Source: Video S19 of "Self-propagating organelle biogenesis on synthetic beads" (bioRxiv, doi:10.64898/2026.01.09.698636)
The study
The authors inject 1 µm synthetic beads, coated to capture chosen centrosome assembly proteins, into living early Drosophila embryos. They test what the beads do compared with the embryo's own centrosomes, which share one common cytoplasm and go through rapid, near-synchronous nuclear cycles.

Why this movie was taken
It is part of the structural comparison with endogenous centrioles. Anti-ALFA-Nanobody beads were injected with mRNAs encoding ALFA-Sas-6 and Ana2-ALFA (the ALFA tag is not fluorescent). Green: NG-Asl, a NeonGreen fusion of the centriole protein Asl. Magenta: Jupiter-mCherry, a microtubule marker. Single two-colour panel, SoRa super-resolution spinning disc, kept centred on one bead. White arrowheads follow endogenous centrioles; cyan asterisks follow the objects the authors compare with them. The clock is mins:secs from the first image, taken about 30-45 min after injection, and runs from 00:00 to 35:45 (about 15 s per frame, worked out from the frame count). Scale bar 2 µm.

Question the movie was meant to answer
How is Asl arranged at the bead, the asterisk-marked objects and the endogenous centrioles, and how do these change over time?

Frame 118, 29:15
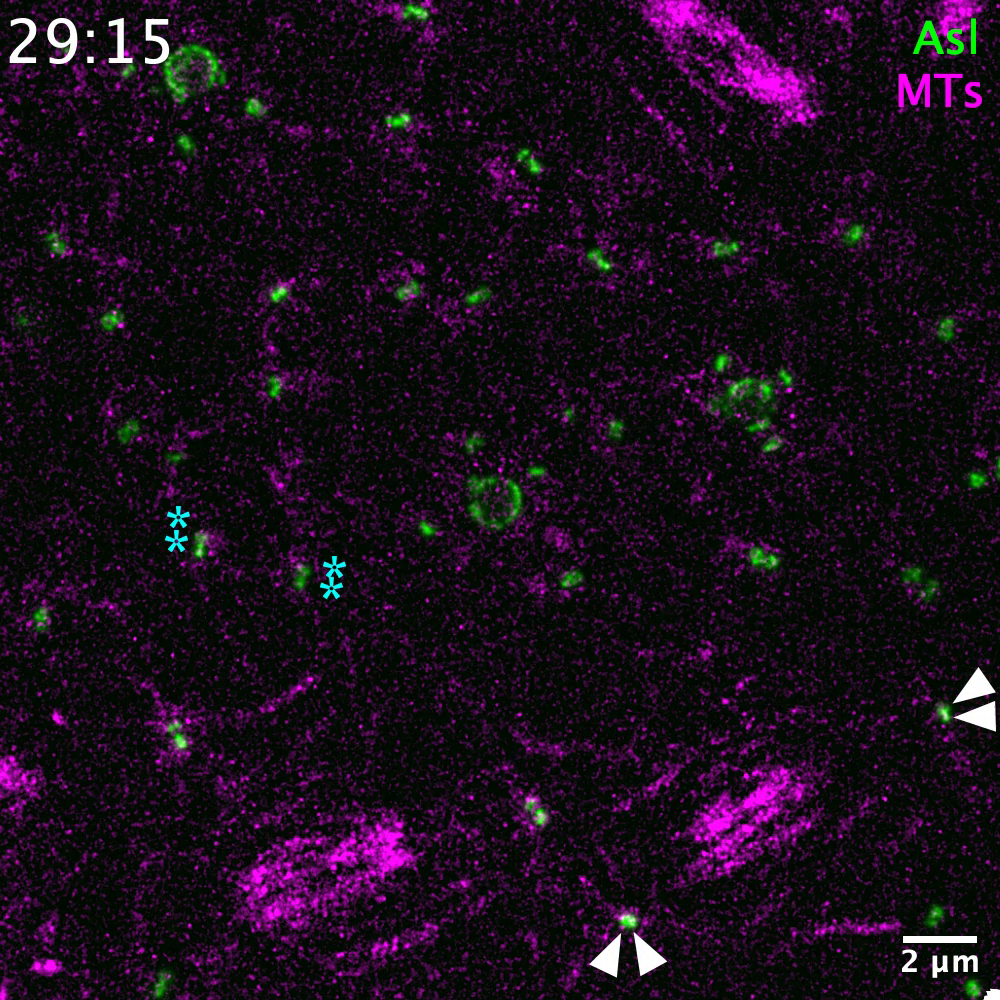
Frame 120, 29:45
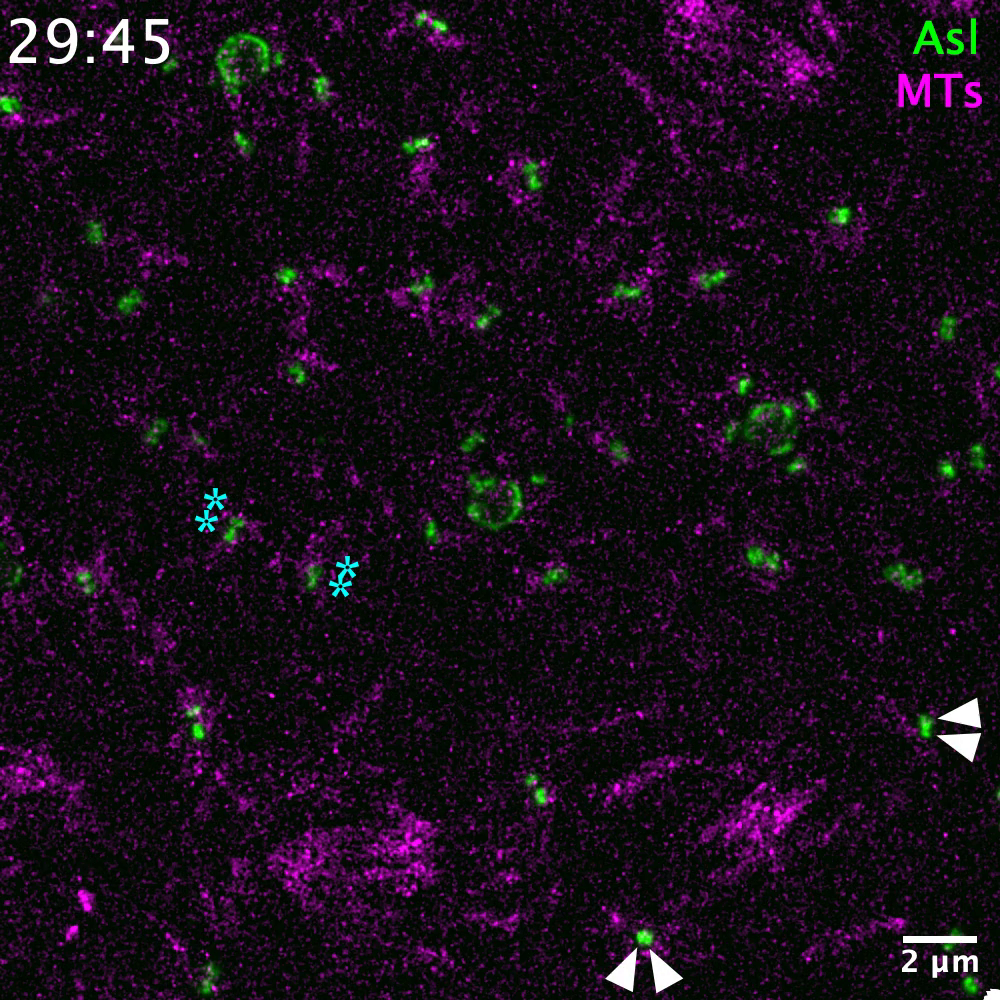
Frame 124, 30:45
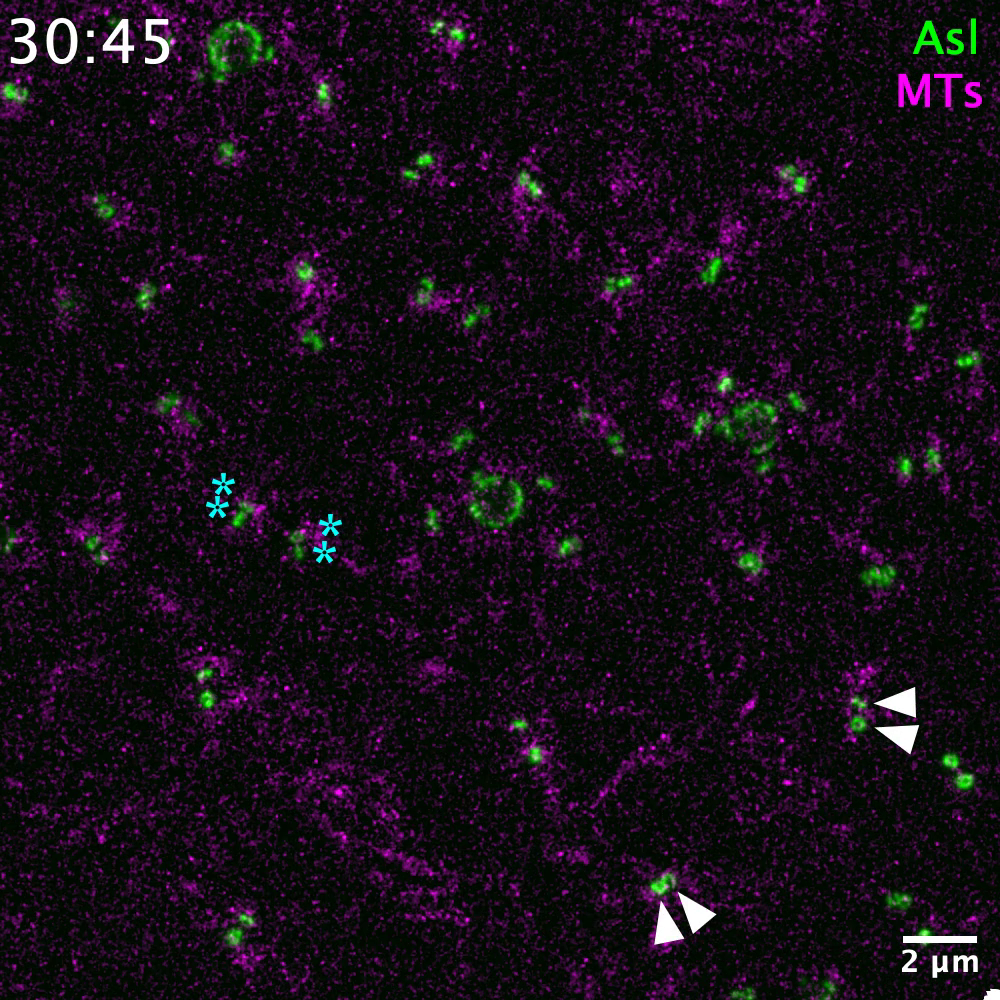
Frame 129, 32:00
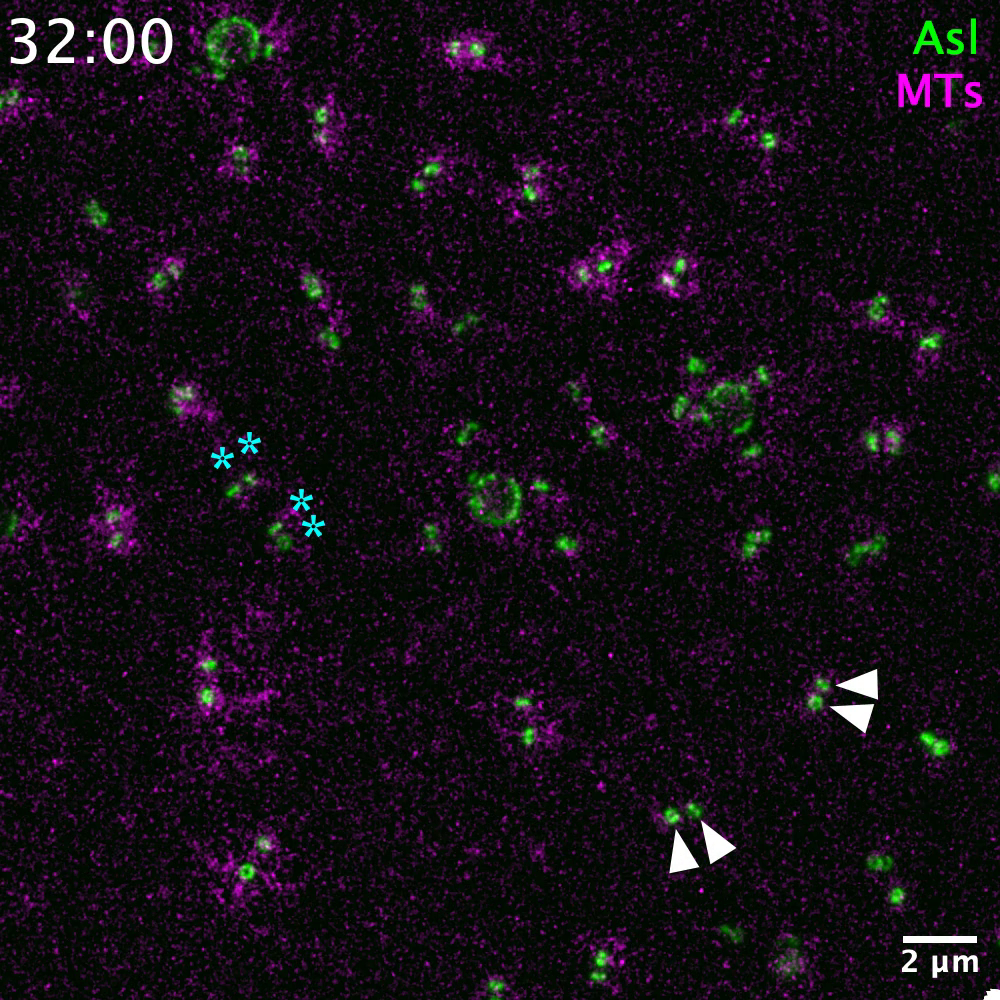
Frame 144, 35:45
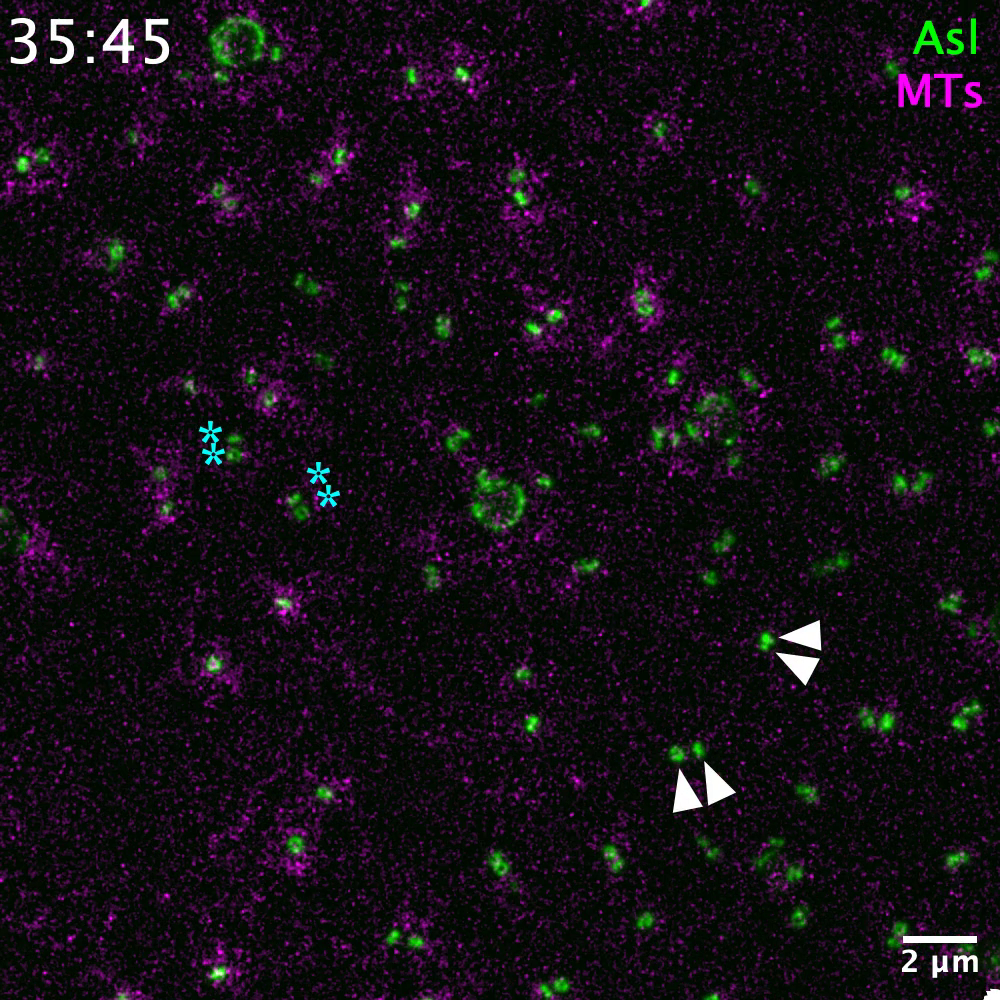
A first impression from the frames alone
Centrioles from the disordered spindle lose their asters in the next interphase although they keep bright Asl and disengage. Seen: both arrowheaded pairs have little Jupiter by about 32:00 and stay nearly bare, although one pole had gained signal at 29:15. Pairs left by the neighbouring bipolar spindle keep asters for most of this time. The lower arrowheaded pair stays a sharp ring-and-partner at about 0.6 µm, so defocus alone is a weak explanation for that pair. Known: after DNA damage or failed division, fly syncytial embryos can inactivate centrosomes and drop the affected nuclei from the cortex. Inference: the tripolar division may have triggered a similar local response that removes microtubule organisation but leaves Asl and disengagement intact. The movie has one abnormal spindle and no DNA marker.

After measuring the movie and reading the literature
Centrosomes of one odd spindle lose their microtubules
In one fly embryo, the centriole pairs at both poles of a spindle with a stray third arm lost most of their surrounding microtubules within about five minutes of dividing, while keeping their Asl rings and barely moving apart, but a nearby unmarked pair was already just as bare and two other three-armed spindles did not do this at the same stage.

In these embryos many centrosomes share one cytoplasm, so two poles of one spindle behaving unlike their neighbours suggests something local. The tests that would settle why were not possible here: no DNA or PCM marker and no z-stack. The one test that could be run, whether other three-armed spindles do the same in interphase, came out against (0 of 2).

The observation holds for 2 of 2 arrowheaded pairs from 1 spindle. After anaphase their asters matched those of the neighbouring spindle. Between about 31:00 and 33:15 Jupiter fell from 24-29 to 7-8 units, against about 2-4 in empty cytoplasm, while the neighbouring poles kept 21 and 30. The lower pair still shows a crisp Asl ring. One cycle earlier the same lineage dipped after a normal division but recovered in about four minutes.

Several measurements weaken the story. The nearer neighbour also fades, to 13. The lower pair's Asl falls by a third, and its rank briefly recovers at frame 140. This corner is microtubule-poor for everything. An unmarked bright-Asl pair was equally bare a full cycle earlier, so an odd spindle is not needed.

Other details refine it. The third arm has no Asl at its tip in plane and is shed as a single bipolar midzone forms. The centrioles come apart but stall at about 0.6 um while neighbours reach 1.4-1.6 um. The two poles approach, from about 10 to under 4 um, while the one control spindle's stay near 9 um.

In Video S1 six daughters of a tripolar spindle kept normal interphase asters, then all six faded at the next mitotic entry and built no spindle. In Video S8 a first three-armed division was followed by strong asters and another spindle. Video S9 ends too soon.

The leading account, at about 40%, is that division failed or nuclei were lost, leaving free centrosomes. It is inference, and incomplete: bead-derived particles without nuclei often do carry asters. Damage-type inactivation and a regional or depth effect each remain plausible.

Figure 7 and the passages read discuss only Asl geometry; Figures 3 and S14 were not opened. Centrosome inactivation, nuclear fallout and free centrosomes are established in fly embryos. What is left is one live interphase example with Asl rings still visible: a new case of a known kind, resting on one spindle.

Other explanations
1. Damage-type (Chk2) centrosome inactivation, about 20%; can coexist with nuclear loss. For: both poles together; known response. Against: the cited work describes it in mitosis, here it is in interphase; no DNA marker; S8 counterexample. Untested.
2. Regional or depth effect, about 20%. For: the corner is MT-poor for all objects, R was bare earlier, A loses about a third of its Asl signal, N1 also declines. Against: A shows in-focus rings to frame 142; A and B had strong asters in the same corner minutes earlier; N1 keeps 2-3x more signal at frames 132-136. No z-stack, so not excluded.
3. Ordinary early-interphase dip in a lengthening cycle, about 10%. For: the same lineage dipped after the normal division. Against: it recovered by about 4 min; here it is still low at over 7 min. The movie ends there, so late recovery is not excluded.
4. Competition from rising numbers of bead-derived particles, about 5%. For: other dots rise from about 20-40 to over 100. Against: N2 and N3 stay strong.
5. Bleaching or display scaling: rejected; N2 is stable in the same frames.
About 5% is left for causes not considered.

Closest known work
Nearest, opened: PMC3566930. mof mutant fly embryos show mitotic bridges, anastral spindles, free centrosomes, nuclear fallout and Chk2-linked centrosome inactivation, and it summarises earlier work that damaged or incompletely replicated DNA inactivates centrosomes in mitosis. Same: abnormal division, centrosomes losing microtubule function. Differs: mutants, mitosis, mainly fixed material in the passages read, no Asl rings. 
Opened: PMC3154958. Centrosomes detach from nuclei in polo/tws embryos; its introduction says free centrosomes arise by detachment or nucleus-free duplication, and that DNA damage inactivates centrosomes and the nucleus sinks. Same: free centrosomes. Differs: genetic cause; no interphase aster time course in the passages read. 
Known only through their citations: Sibon 2000, Takada 2003, Archambault and Pinson 2010. 
Not opened, abstract opening only: PMC9210305 (centrocortin and centrosome separation), PMC9910410 (de novo organising centres joining spindles). 
Left as new: one live example, at both poles of one spindle, of interphase Jupiter loss with Asl rings still visible and separation stalled.

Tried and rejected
The first automatic track of pair A slipped to another dot after frame 124; replaced with hand-checked coordinates. Averaged green or Jupiter background gave no usable nuclear shadows. Automatic arrowhead-to-aster pairing in S8 and S9 was unreliable and was replaced by labelled montages, whose field medians for S8 include noise peaks and were not used. The six S1 dots were followed by position between montage frames, not by continuous tracking; dots near there read 62-105 at frame 36, but their identity across mitosis was not traced. Separation of the asterisk CLiPs was judged by eye, not measured. Bleaching and repeated frames rejected. A first draft said CLiPs share the weak asters and small separation of the arrowheaded pairs; dropped, because a check and the stills do not support it.

